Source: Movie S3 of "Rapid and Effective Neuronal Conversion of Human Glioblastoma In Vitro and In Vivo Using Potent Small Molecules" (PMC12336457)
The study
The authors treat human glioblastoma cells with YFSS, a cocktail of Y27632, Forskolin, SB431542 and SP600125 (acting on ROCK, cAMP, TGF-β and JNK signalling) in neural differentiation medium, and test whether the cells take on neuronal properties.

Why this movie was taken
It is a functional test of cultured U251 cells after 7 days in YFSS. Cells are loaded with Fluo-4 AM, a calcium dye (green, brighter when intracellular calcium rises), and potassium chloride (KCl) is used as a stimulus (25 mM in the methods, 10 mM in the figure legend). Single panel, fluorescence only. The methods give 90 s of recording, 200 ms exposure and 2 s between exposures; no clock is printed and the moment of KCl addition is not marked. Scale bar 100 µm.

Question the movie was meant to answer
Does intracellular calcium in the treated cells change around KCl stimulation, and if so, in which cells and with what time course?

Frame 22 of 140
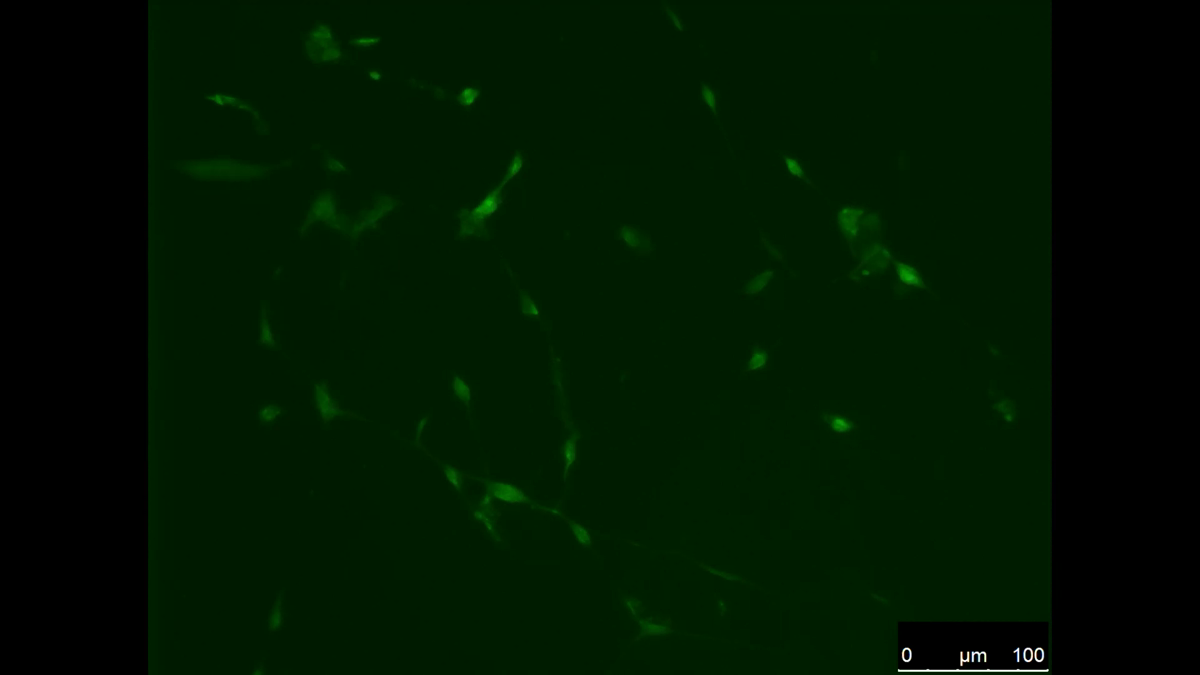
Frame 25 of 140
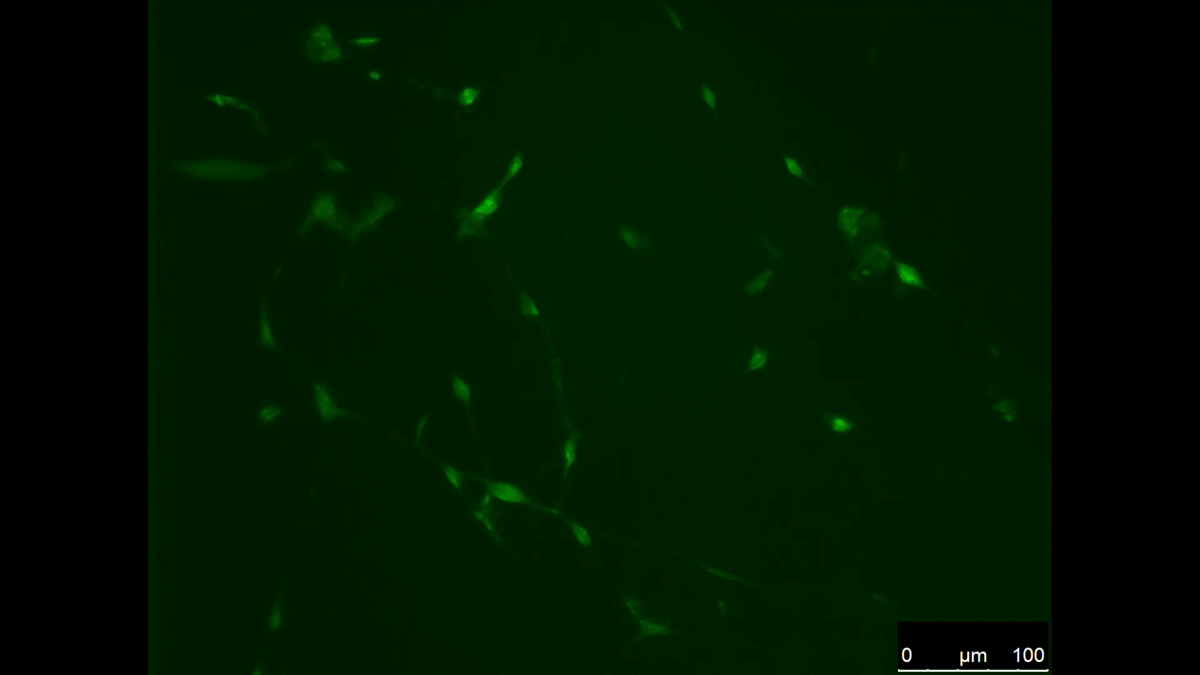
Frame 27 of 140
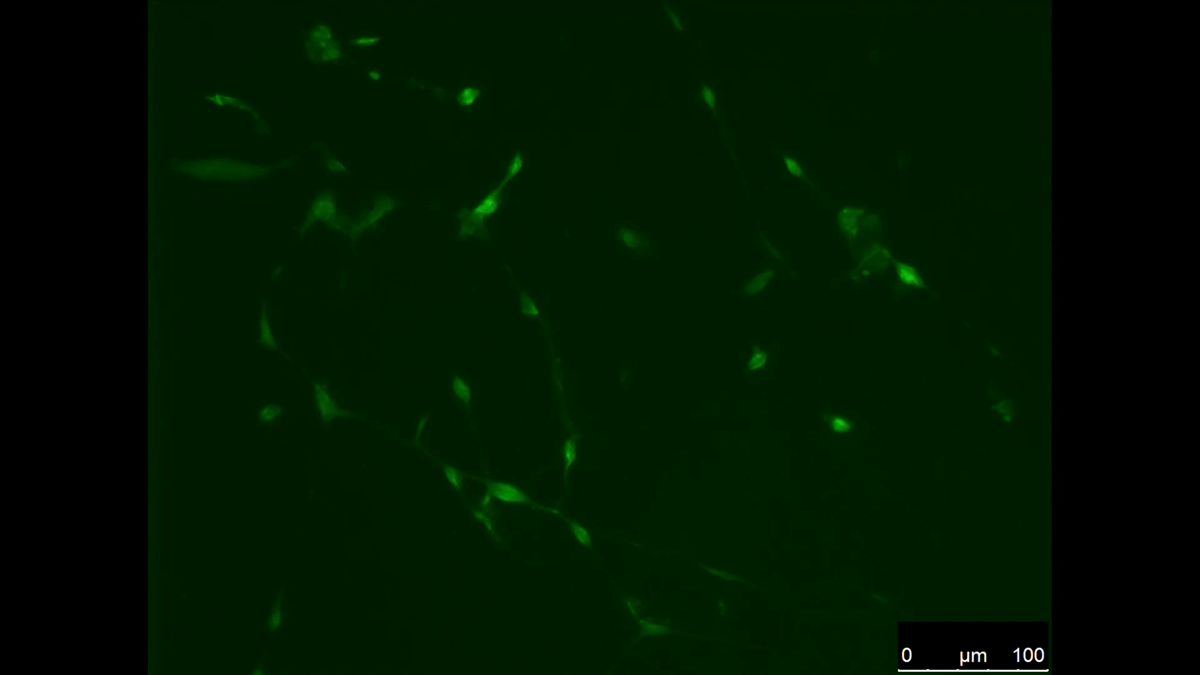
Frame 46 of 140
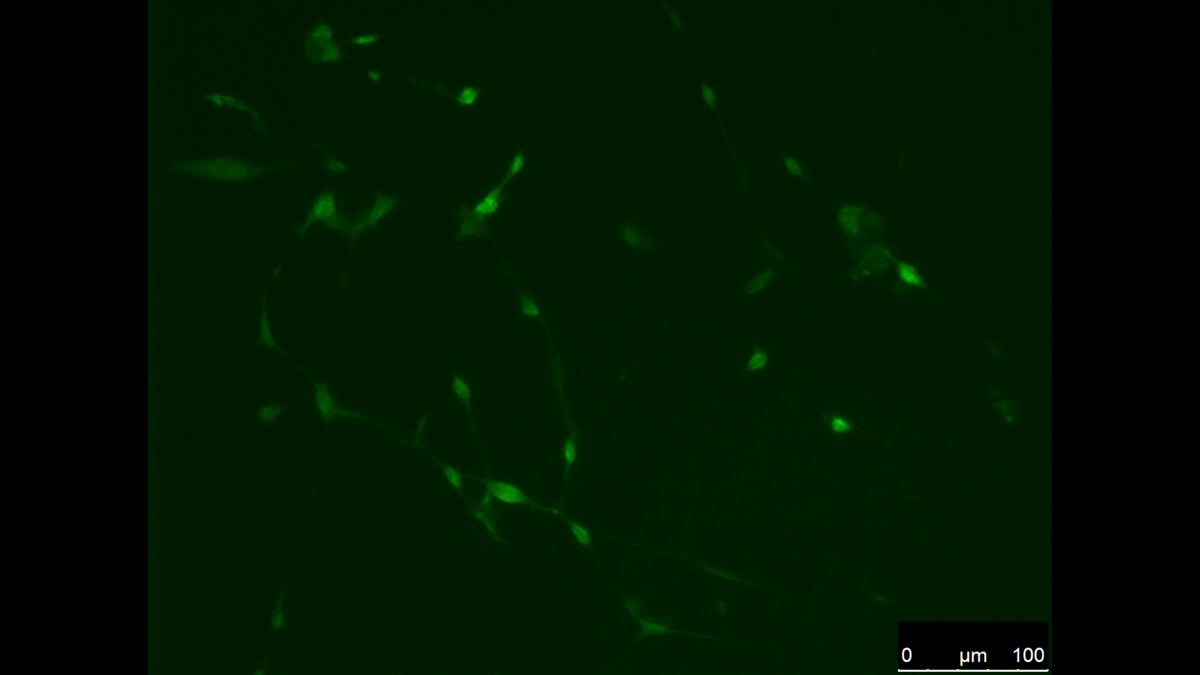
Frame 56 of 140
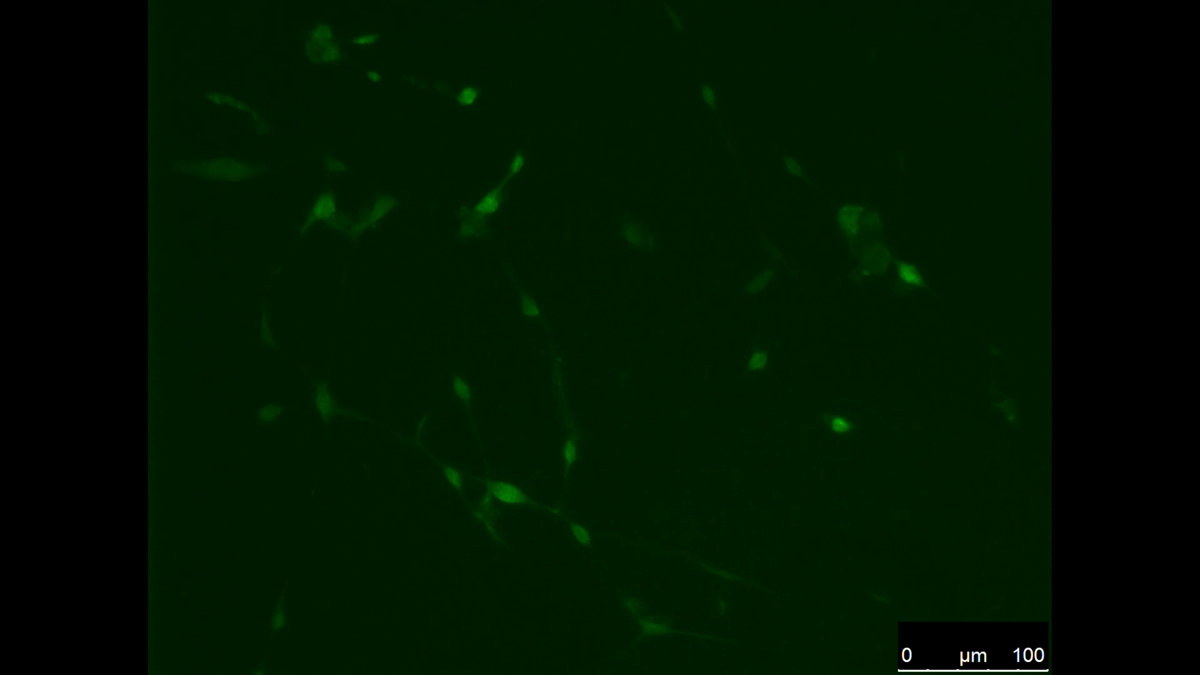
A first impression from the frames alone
The response rises slowly and then decays fully, without a plateau. Fluo-4 climbs until about frame 35 and is back near its start by frames 70-80, with no wash visible. Sustained KCl depolarisation in neurons commonly leaves a maintained calcium elevation. A full return within tens of seconds suggests strongly inactivating channels, a finite store release, or dilution of a local KCl bolus. The shape could separate a neuron-like mechanism from a glial one. Focus and bleaching may distort the tail, but the notes record that total signal rose several-fold with little change in width.

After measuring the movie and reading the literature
Potassium-triggered calcium pulse that fades without plateau
When potassium was added to treated tumour cells, the calcium dye brightened over several exposures and fell back near its starting level in 28 of 32 measured cells, as the paper's own graph shows, but with no controls the shape cannot tell a neuron-like from a glial response.

The question this movie cannot answer comes first. There was no steady potassium perfusion, vehicle-only addition, blocker, untreated cell or neuron, so the cause of the calcium fall is untested. What is seen is ordinary and already plotted in the paper.

The file holds about 58 exposures, each repeated two or three times. A one-exposure flash and the displacement of a loose clump immediately afterwards mark the addition at frames 13-16. Dye signal then reaches half its rise at exposure 8, peak at 14, half-decay at 22 and baseline near 34 (frame 80). In 28 of 32 measured cells the raw signal is within 10% of baseline by exposure 33. Cells chosen from pre-stimulus frames agree: 30 of 32 rise.

Most of this is not focus. Light integrated over each cell's wider territory, which a focus shift should largely conserve, rises at least 1.5-fold in 32 of 32 cells, median 2.8-fold, and returns within 10% in 28 of 32. A non-responding speck does gain about 25% at addition, so some focus change is superimposed. The word 'fully' is less safe. The signal ends at 0.62 of baseline, and an assumed bleaching of 1% per exposure would leave 17 of 32 cells more than 10% above baseline at exposure 33. The flat pre-stimulus baseline argues against that much loss but is short.

The companion U87 movie repeats the pulse, less completely: 7 of 32 cells remain raised at the end. In neither movie is timing ordered across space, and in both, cells that rise late fall late (rho 0.48 and 0.50 by integrated light). That points to some cell-specific timing, against a purely shared fading stimulus. Yet the addition visibly stirs the bath, and a bolus wider than the field would leave no gradient. I give a fading stimulus 35%, self-termination 30%, a response to the addition itself 20%, a hidden plateau 12% and focus alone 3%. No reading is secure enough to call the cells neuron-like or glial.

Figure 1M of the source paper plots this same curve for both lines, including the U251 fall below zero, and Figure 1L labels this field U251. The text comments only on the rise; the supplement, read in full, adds no calcium control. KCl is 25 mM in Methods and 10 mM in the legend, and the figure axis implies about 1 s per exposure, not 2 s. The nearest related study opened used an undifferentiated comparison and channel blockers with the same stimulus type; those are what is missing here.

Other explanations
1. Cells end the rise themselves under maintained KCl (channel inactivation, clearance), about 30%. For: late-rise/late-fall coupling in both movies, 28 of 32 return. Against: K+ not shown to stay up; no blocker or patch recording found; 7 of 32 S2 ROIs do not return.
2. Response to the addition itself (shear or ATP, store release), about 20%. For: fluid movement at onset; transient, returning responses to shear or ATP are common in glia-like cells (established knowledge, not tested). Against: no spreading wave or spatial order; no vehicle control either way.
3. A small maintained calcium plateau hidden by bleaching, dye loss or focus relaxation, about 12%. For: tail at 0.62 of baseline; a 1% per exposure loss would leave 17 of 32 (S3) and 18 of 32 (S2) above 10% at exposure 33. Against: flat pre-stimulus baseline.
4. Focus or optical change as the whole signal, about 3%. For: flash and sharpening at addition. Against: integrated light rises at least 1.5-fold in 32 of 32, while the speck control rises about 25%.

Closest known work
PMC12336457 (source, opened): Fig. 1M plots the same rise, return and U251 undershoot. Left as new: only per-cell counts, timing coupling and artefact checks; not a new phenomenon.
PMC13153280 (opened, passages): F11 cells; 30 mM KCl signal 62% higher after differentiation and reduced by L-type blockers, with an undifferentiated comparison. Same assay logic; controls differ; amplitude is reported, decay is not in the passages read.
PMC8508770 (opened, passages): 35 mM KCl responses in hippocampal neurons, Fura-2, channel blockers; decay not compared.
PMC5697826 (C6 glioma), PMC6401026 (human GBM), PMC10879881 and PMC7487818 (all opened, passages): chemical conversion tested by patch clamp or electrophysiology; no KCl calcium decay in the passages read. 
Eight searches of open papers found none analysing this decay in converted glioma cells; that is a limited search.

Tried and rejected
Spatial wave or gradient: none found in S3 or S2. Focus-only: rejected by integrated light. In ten hand-checked objects the frame 12 to 36 change in integrated light was 1.5 to 4.4-fold in nine cells and 1.08 in the speck; my first draft wrongly called this three- to four-fold throughout. Peak-selection bias: removed with pre-stimulus masks. Amplitude-decay correlation: rho 0.57 in S3, not repeated in S2 (0.06). S2 bright round bodies saturate (255) with dark centres, and a blurred object drifts in near exposure 21; I did not test whether these explain the S2 ROIs that stay raised. The tail below baseline cannot be read as a true calcium undershoot. A check failed for memory and was replaced by a check.

